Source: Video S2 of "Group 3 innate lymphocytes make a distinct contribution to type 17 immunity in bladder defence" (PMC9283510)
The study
The authors study type 17 immune cells, which include group 3 innate lymphoid cells, Th17 cells and γδ T cells, in mouse and human bladder. They challenge mice with uropathogenic Escherichia coli (UPEC, strain UTI89), instilled into the bladder through a catheter.

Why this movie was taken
To follow reporter-positive cells in the bladder of a live mouse by intravital two-photon imaging. The mouse carries a GFP reporter for Rorc (RORγt), so type 17 cells as a group are green; GFP alone does not tell the cell types apart. Collagen is grey. Yellow lines are computed cell tracks, not a stain. The movie concerns UPEC infection; whether it also contains an uninfected clip for comparison is not certain from the material available. A text card comes first. Scale bar 50 µm. A clock is printed in the frames and reads 00:05:20 (taken as h:min:s) at the end; the frame interval and the time after infection are not stated.

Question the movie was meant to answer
How do RORγt-GFP cells behave over time in the bladder, and does UPEC challenge affect this behaviour?

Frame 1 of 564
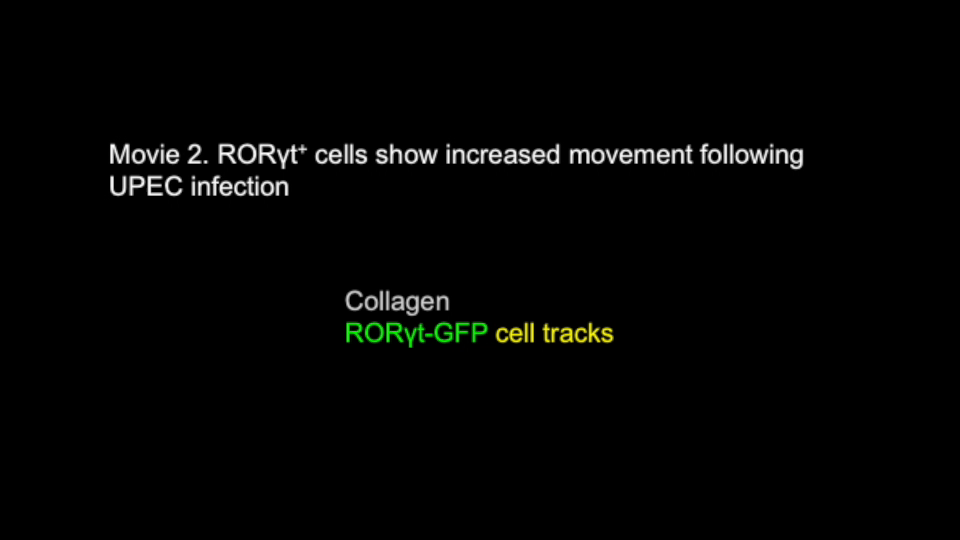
The system is the bladder wall of a living mouse and the type 17 immune cells in it. A urothelium seals off the urine; beneath it lies a collagen-rich lamina propria, then smooth muscle. Cells that express RORγt include group 3 innate lymphoid cells, Th17 cells and γδ T cells. In other barrier tissues they are known to respond to IL-23 and IL-1β by releasing IL-17 and IL-22. In UPEC-infected mouse bladder, IL-1β rather than IL-23 rises and activates ILC3s, whose IL-17A recruits neutrophils, while IL-22 seems dispensable for clearance (PMC8867143). UPEC binds and invades the urothelium, so its alarm signals could reach these cells quickly.

The experiment asks whether infection changes how they move. A cell that stays put samples a small neighbourhood, whereas one that crawls on actin-driven protrusions can search more tissue or follow chemokines. The Rorc-GFP reporter marks the group without separating its members, collagen shows the matrix they must move through, and the computed tracks record their paths.

No tissue is visible yet, so the cells' present state is unknown. The opening card says that RORγt⁺ cells move more after UPEC infection, but this is the authors' conclusion. Testing it here needs cells displaced relative to the collagen, and an uninfected comparison to support "increased".

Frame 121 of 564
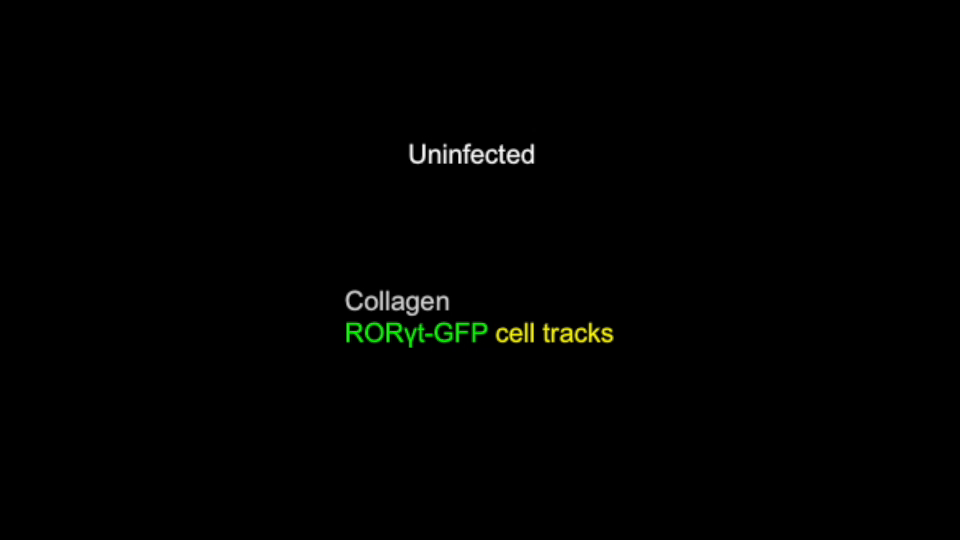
The bladder about to be shown is uninfected, so its type 17 cells should reveal their resting behaviour, without UPEC on the urothelium. The card reads "Uninfected", which settles the earlier doubt about whether the movie includes a comparison; no tissue or cell has appeared yet, so nothing about motility can be read.

In other barrier tissues, many resident ILC3s and γδ T cells stay within a small territory at steady state, held by adhesion to matrix and stroma, though some γδ T cells patrol even without infection. Bladder cells could do either, and a mixed population could show both. Resting cells would probably probe with protrusions or jiggle in place, giving short, knotted tracks, while patrolling cells would give longer ones. Breathing, pulse and bladder filling also move the wall, so a track counts as crawling only if the cell shifts relative to nearby collagen. Whether this mouse was mock-catheterised is not stated.

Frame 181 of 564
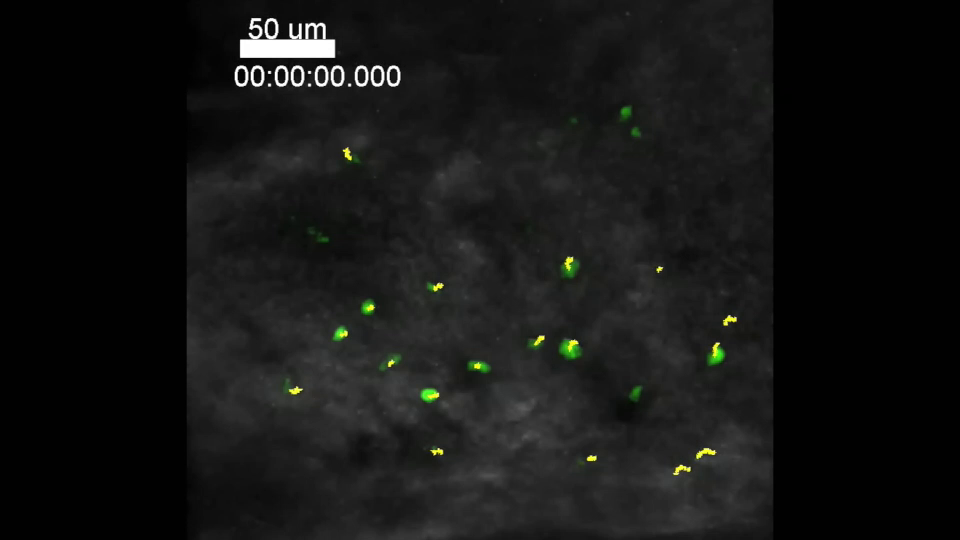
In the uninfected bladder, type 17 cells already sit in the wall as a sparse resident population, ready before any bacterial challenge. About fifteen to twenty RORγt-GFP⁺ cells lie scattered singly through hazy collagen, mostly round or oval and about 8-12 µm across, without long protrusions. That shape fits lymphocytes at rest or crawling slowly, but cannot separate ILC3s from γδ T or Th17 cells. Differences in GFP brightness may reflect reporter level or depth.

The clock reads zero yet tracks are already drawn, so they probably show each cell's whole path in this clip. Most span roughly one cell diameter or less, which suggests that these cells remain in small territories. Several tracks run in similar directions among neighbours, so wall drift may account for part of even this small displacement. A few tracks lack a visible cell, perhaps because it enters focus later. Actual movement relative to collagen remains to be seen.

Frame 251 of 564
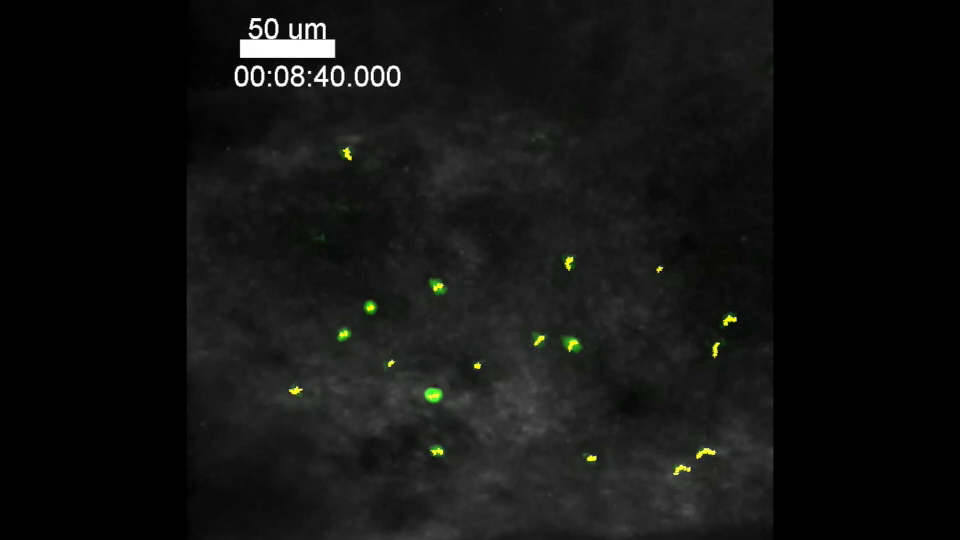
The uninfected type 17 cells hold their positions: over 8 min 40 s of tissue time, the cells that can be followed move only about 1-4 µm, less than a cell diameter. That is a net rate below 0.5 µm/min, whereas crawling T cells in other tissues often cover several µm per minute; resting ILC3s in gut villi are likewise largely arrested, at under 2 µm/min (PMC9477741). Much of even this is not locomotion: around the brightest cell, left of centre, the collagen texture itself slides about 2-3 µm in the cell's direction, so the cell rides with its matrix. The collagen is too hazy to make the same test near every cell.

The cells are not inert, perhaps: the large central cell and its smaller neighbour change from rounded to more angular outlines, which could be actin-driven probing, or a different optical slice through them. Adhesion to matrix or stroma, with little chemokine drive, probably keeps them in place.

Several cells fade between 0:40 and 3:20 while others brighten and the collagen texture changes, so a depth shift explains this better than departure or reporter loss. The unchanged tracks confirm that they show whole paths.

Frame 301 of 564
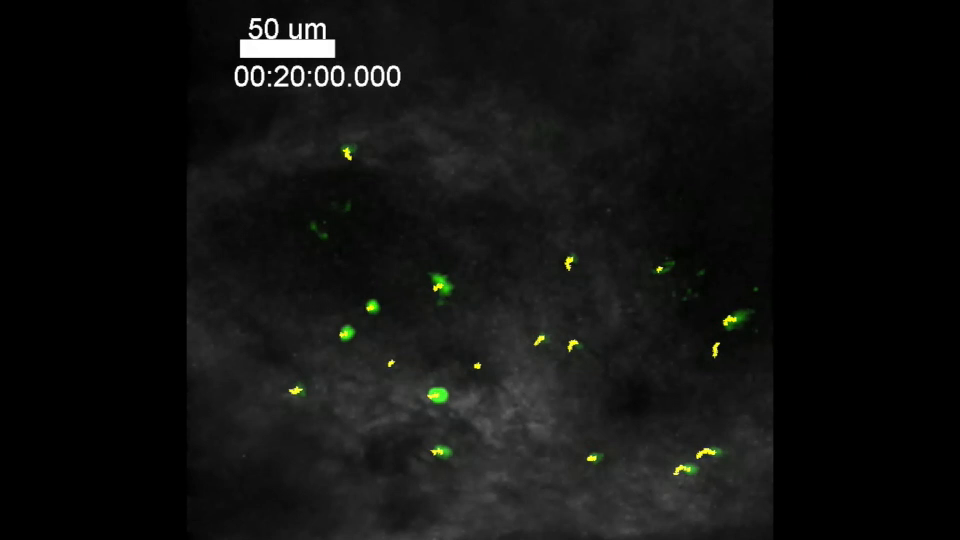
The uninfected type 17 cells still stay in place, and what displacement they show is mostly tissue motion. Over 11 min 20 s, the cells left of and at the centre shift only about 1-3 µm, all toward the same side, and around the brightest one the collagen slides by the same 2.5-3 µm. Slow wall drift, perhaps from bladder filling, therefore carries cells and matrix together. Cells near the right edge shift farther, about 4-8 µm the same way, while the collagen there moves roughly 3-4 µm; because they are also brightening into focus, slow creeping is possible but not secure.

One cell above the centre behaves differently: it lengthens gradually from about 12 to 16 µm and becomes lobed and pointed, with a thin extension by about 17:00, while its two round neighbours barely change. This could be actin-driven probing without travel, although a new optical slice or an overlapping second cell could look similar.

The pair right of centre fades between 10:40 and 18:00 as cells farther right brighten. That pattern fits continuing, uneven depth drift better than GFP loss or recruitment, so the total number of resident cells cannot be judged from those visible.

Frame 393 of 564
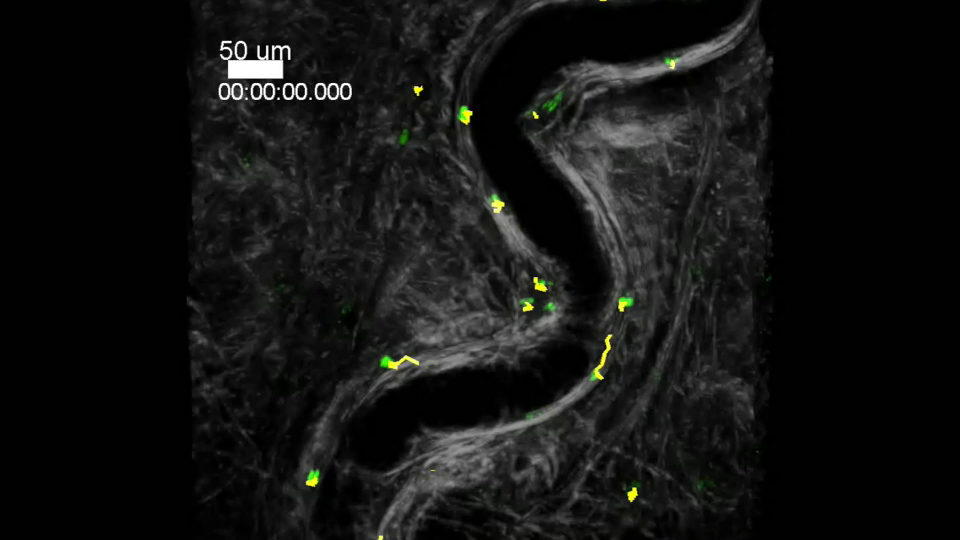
The type 17 cells are now seen in a bladder challenged with UPEC, where many sit in or beside dense collagen lining a winding, collagen-free channel, with three grouped inside one bend. The channel, about 50-60 µm wide, could be a blood vessel with its adventitial sheath or a urothelial fold cut in section. The study's companion movie, with vessels labelled, shows RORγt-GFP cells beside vessels up to about 40 µm wide, but also a collagen-free layer next to the lumen, so whether these cells are perivascular or near the infected surface is uncertain.

The clock is back at zero with tracks already drawn. If these again show whole paths, most cells stay local, but two take paths roughly 30 and 40 µm long along the collagen lining. The uninfected tracks spanned only about 10 µm at most. Aligned collagen could guide such crawling, and infection-induced chemokines or IL-1β, the cytokine that activates ILC3s in UPEC-infected bladder (PMC8867143), might trigger it, though neither is seen.

This fits an infection effect limited to some cells, but the tissue region, zoom and perhaps clip length differ, and no displacement has been seen yet.

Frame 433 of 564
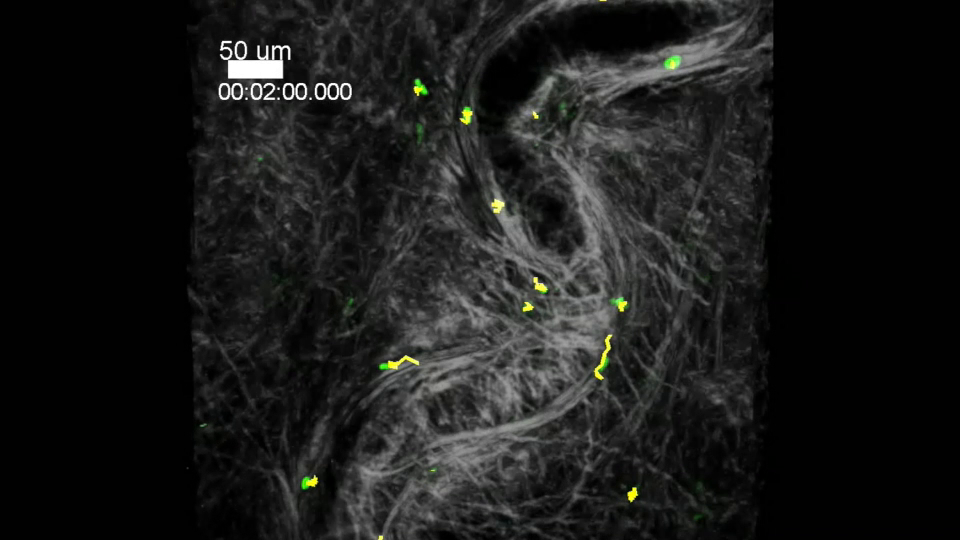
At least one type 17 cell in the UPEC-challenged bladder is probably crawling: the cell on the right-hand collagen lining backs away from the end of its track and advances about 15 µm along the fibres, almost all between 0:40 and 2:00. That is roughly 10 µm/min, within the range of fast T cells elsewhere, and could reflect actin-driven migration guided by aligned collagen. Its nearest tracked neighbour shifts only a few micrometres, in another direction, so drift alone is a weaker explanation. The cell with the other long track has not yet advanced, and most others stay local. Several cells shift together at 0:40 and then partly back, which fits wall motion of several micrometres.

Crossing collagen fibres now span much of the channel while its sides hold position, so the optical plane has probably moved into its roof or floor rather than the channel collapsing. This also explains why the trio fades and another cell appears, without migration or recruitment. A vessel or a fold remains possible.

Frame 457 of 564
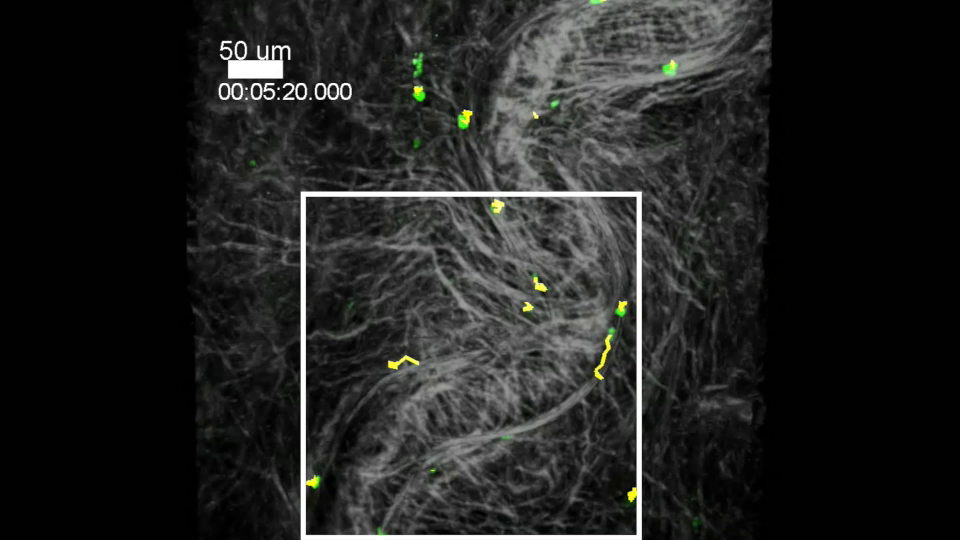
A type 17 cell in the UPEC-challenged bladder keeps crawling. The cell on the right-hand collagen lining covers about 26-30 µm more along the fibres between 2:00 and 5:20, roughly 8-9 µm/min, and ends near its neighbour. The lining itself stays within about 2 µm and that neighbour shifts about 8 µm the opposite way, so wall drift cannot explain the advance. Holding one direction along aligned collagen suggests contact guidance, perhaps with a chemokine cue that is not visible here. T cells in inflamed skin also follow collagen fibres (PMC7393769).

The other long-track cell now moves too. Its GFP can be followed at every time point from one end of the track at 2:00 to the far end by 4:00, about 27 µm, while the collagen beneath it barely shifts; it then fades. This makes it probably a second crawling cell. Most others stay local.

Collagen now covers the whole channel, which fits continued depth drift. A beaded GFP-positive strip about 20 µm long that appears beside the channel's upper limb after 3:20 is therefore probably a cell entering the plane rather than a recruit.

This clip stops at 5:20, shorter than the uninfected one, yet contains longer paths. That supports greater motility in a minority of cells, though region and sampling still differ. The authors' box encloses both long tracks.

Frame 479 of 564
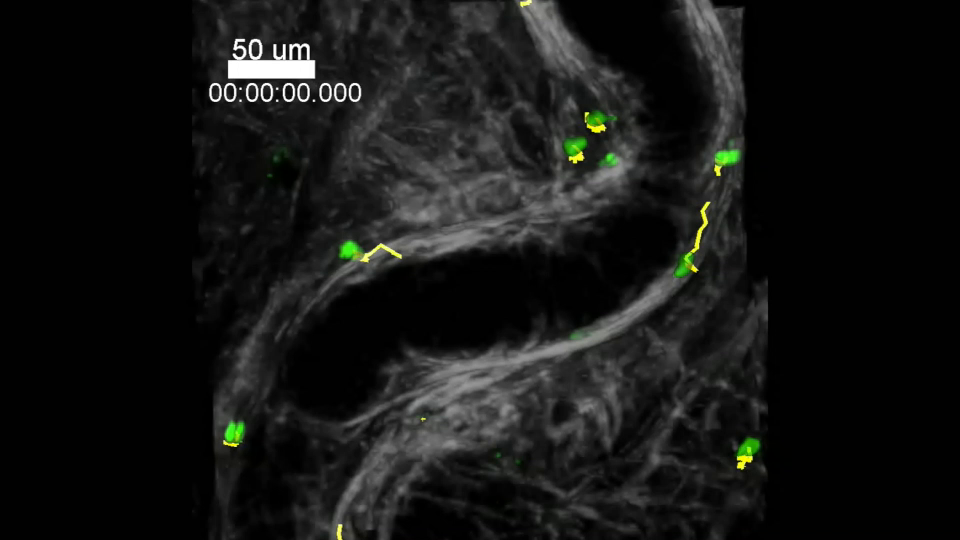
The same type 17 cells in the UPEC-challenged bladder are shown again from time zero, now enlarged. The channel reopening and the cells returning to their starting points are therefore a replay of the boxed region, not reverse migration or independent evidence.

The enlargement shows cell shape better. The future crawler is elongated, about 16 µm by 8 µm, and roughly aligned with the collagen fibres before it advances. This suggests that it is already polarised, probably by actin and myosin. The cell at the other long track is rounder, about 12 µm, so its later path is less clearly foreshadowed. One of the grouped trio extends a thin process of about 7 µm although its track stays local, perhaps probing without travelling.

Most cells with short tracks start several micrometres off them, on the same side, which supports shared wall motion. The identity of the channel and the cue for crawling remain unresolved.

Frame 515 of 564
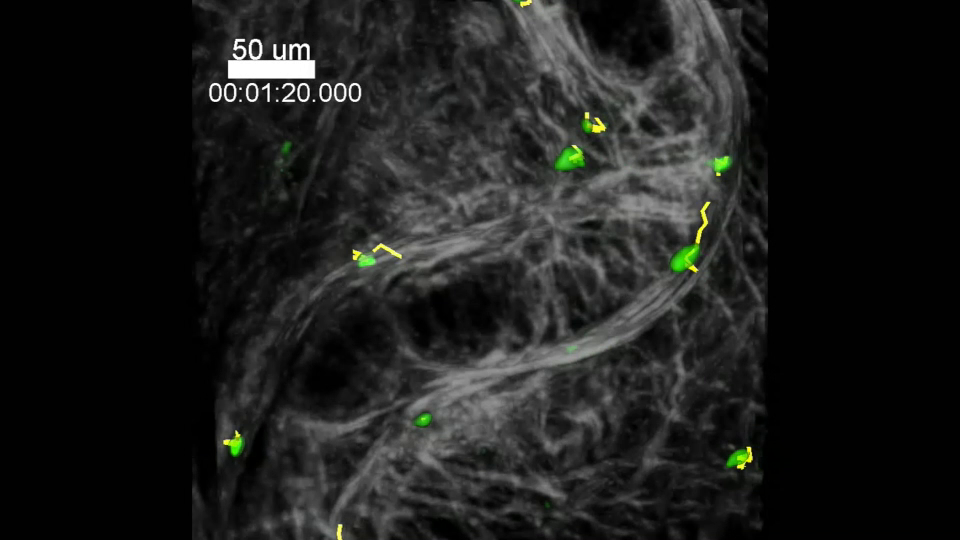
The RORγt-GFP cell on the right-hand collagen lining begins its run during this 80 s of replay. It moves only about 4 µm up the fibres, but nearby cells shift 5-8 µm roughly the opposite way and the lining collagen itself sinks about 2-4 µm. Relative to that collagen it gains about 6-8 µm, so wall motion partly hides its crawling. It stays elongated along the collagen but looks broader, either from a change of cell shape or from a fuller optical slice.

The cell with the other long track is displaced about 11 µm along its lining and flattens; at 0:40 it is drawn out to more than 20 µm. The nearest tracked cell shifts about 8 µm mostly across that direction, and the lining is changing too fast with depth to serve as a reference. This may be the start of crawling or uneven wall motion, and one displacement cannot separate them.

The trio's middle cell enlarges, one partner is lost and the other's process disappears as crossing collagen covers the channel, so depth drift is likelier than retraction or departure.

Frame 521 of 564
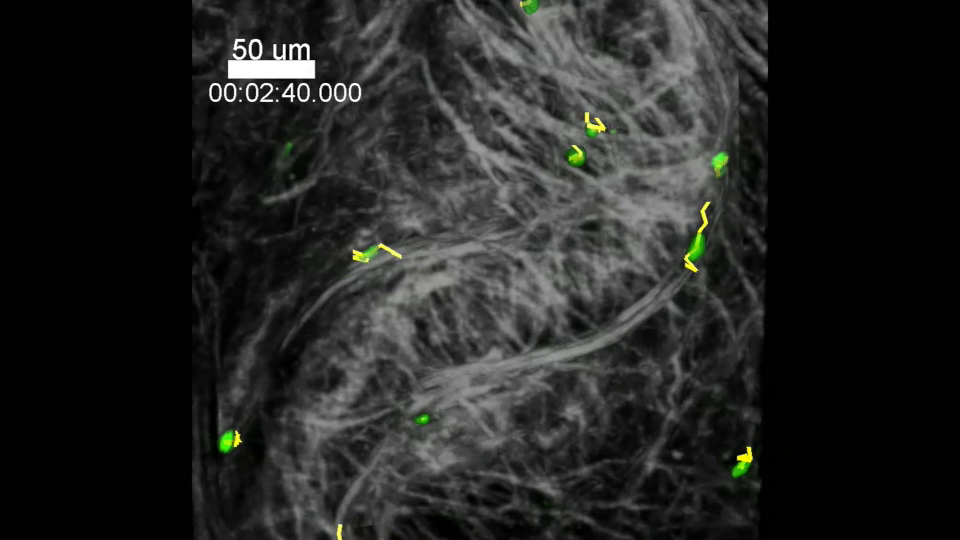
The crawling type 17 cell on the right-hand collagen lining moves in bursts. It advances about 10 µm along the fibres between 1:20 and 2:00, roughly 15 µm/min, then hardly moves by 2:40. The collagen around it shifts by only about 1 µm and its neighbour by about 2 µm, so this is active migration. The cell narrows to a spindle, as expected if it squeezes along the fibres, although a different optical slice could contribute. In inflamed lung, T cells also alternate confined phases with nearly straight runs (PMC5647329).

The cell with the other long track steps back about 10 µm by 2:00, to where it began, then forward about 11 µm and stretches along the collagen. A cell lower on that side also shifts back about 8 µm but recovers little, so wall motion explains part of the retreat better than the forward step. During that step the lining collagen stays almost still, so crawling along it is the likelier reading.

Collagen fills the channel and the gap above it together, which fits depth drift.

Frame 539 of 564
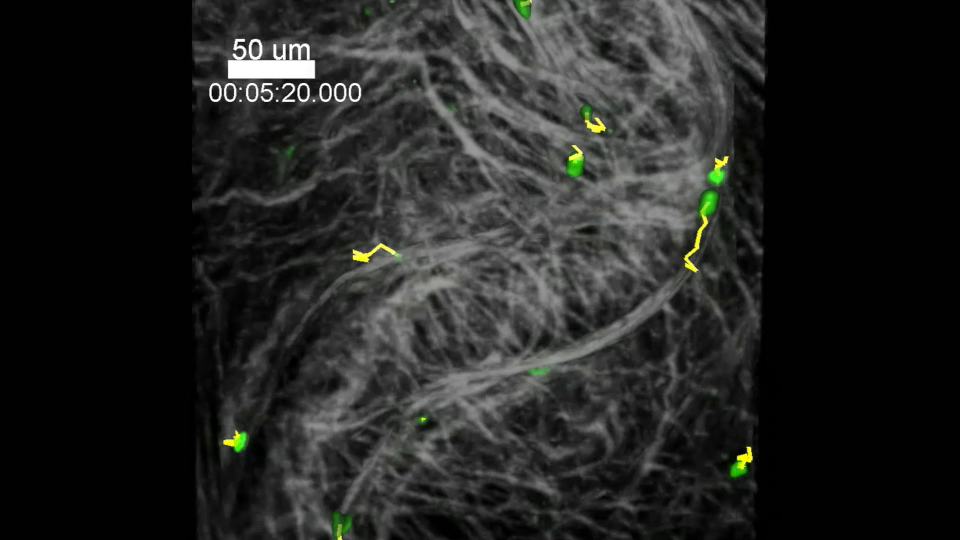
The crawling type 17 cell on the right-hand collagen lining now migrates steadily. It advances about 27 µm along the fibres in 160 s, at roughly 8-14 µm/min without another pause, while the collagen bend stays within about 2 µm and its neighbour shifts about 8 µm the opposite way. Such persistence fits guidance by aligned fibres, with or without a chemokine. It ends shorter and broader, within a few micrometres of that neighbour, but contact or signalling between them cannot be judged. Both cells briefly look doubled toward the same side at 4:00, so wall motion during the scan is likelier than division.

The other long-track cell advances about 16 µm by 4:00 in steps that can be followed one by one, then fades. The lining collagen moves less than 2 µm meanwhile, so it is probably a second crawler, although a cell lower on that side shifts about 7 µm the same way.

Two cells above the channel separate by about 14 µm, so short tracks may hide local crawling, or different optical slices. The clip ends at 5:20, still supporting fast migration in a minority.

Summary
RORγt-expressing type 17 cells live in the collagen-rich bladder wall. In UPEC-infected mouse bladder, IL-1β activates ILC3s, whose IL-17A recruits neutrophils (PMC8867143). This movie shows the cells' position and movement, not that signalling.

In the uninfected bladder, scattered, mostly rounded cells held their places for 20 min. Those that could be followed shifted only a few micrometres, and around the brightest cell the collagen slid by the same amount, so much of that is wall drift. One cell gradually lengthened and became lobed without travelling.

In the UPEC-challenged bladder, most cells also stayed local, but one crawled along aligned collagen beside a channel. It shifted little until 1:20, ran to 2:00, paused until 2:40, then advanced steadily to 5:20, about 40 µm net, while the lining stayed nearly still after 1:20 and its neighbour shifted the opposite way. A second cell probably crawled about 27 µm along the other collagen lining between 2:00 and 4:00. The enlarged sequence replays the same 5:20, so it shows the same events in more detail and is not a second experiment.

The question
Partly answered. Uninfected RORγt-GFP cells were nearly stationary (frames 181-301), with tracks spanning at most about 10 µm in 20 min. After UPEC challenge, one cell clearly crawled at roughly 8-15 µm/min during runs, and another very probably did (frames 393-457, replayed in 479-539). The infected clip is shorter yet has longer paths, which supports increased movement in a minority of cells. Gut ILC3s likewise change from largely immotile to patrolling after inflammation (PMC9477741).

It does not show that UPEC caused the change. Each condition is represented by one region, and the infected region has denser collagen and a channel. Time after infection, mock catheterisation and replicates are not given. Even non-travelling cells jitter by about 4 µm between time points in the infected clip, against about 0.5 µm for well-focused uninfected cells. Part of this is shared wall motion, so short tracks cannot be compared safely.

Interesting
1. Both long paths follow collagen lining the channel. Aligned fibres may guide these cells, whether the channel is a vessel or a urothelial fold; T cells in inflamed skin follow collagen using αV integrins (PMC7393769). I am fairly sure of the alignment, but not that it causes the movement. Label vessels and urothelium, compare matched regions in mock-infected mice, and disturb fibre alignment or integrins.

2. Neighbouring cells behave differently: one runs while most stay local. Motility may belong to one subset, such as γδ T cells, or to cells receiving a local signal. The contrast is convincing, but its cause is a guess. Add subset reporters, and block IL-1β, IL-23 or chemokine receptors during imaging; chemokine blockade arrests patrolling ILC3s in gut (PMC9477741).

3. Faint GFP on the opposite lining, below the channel, appears about 30 µm farther along the fibres at 5:20 than at 0:00, away from the crawler's direction. A very faint spot lies between the two positions at 2:00, and the collagen there drifts only about 4 µm. An untracked cell may be moving the other way, which would argue against one shared gradient. My confidence is low, because the signal is lost for stretches and depth drift could reveal a different cell. Deeper, faster, motion-corrected stacks with sparse photoconversion would settle it.

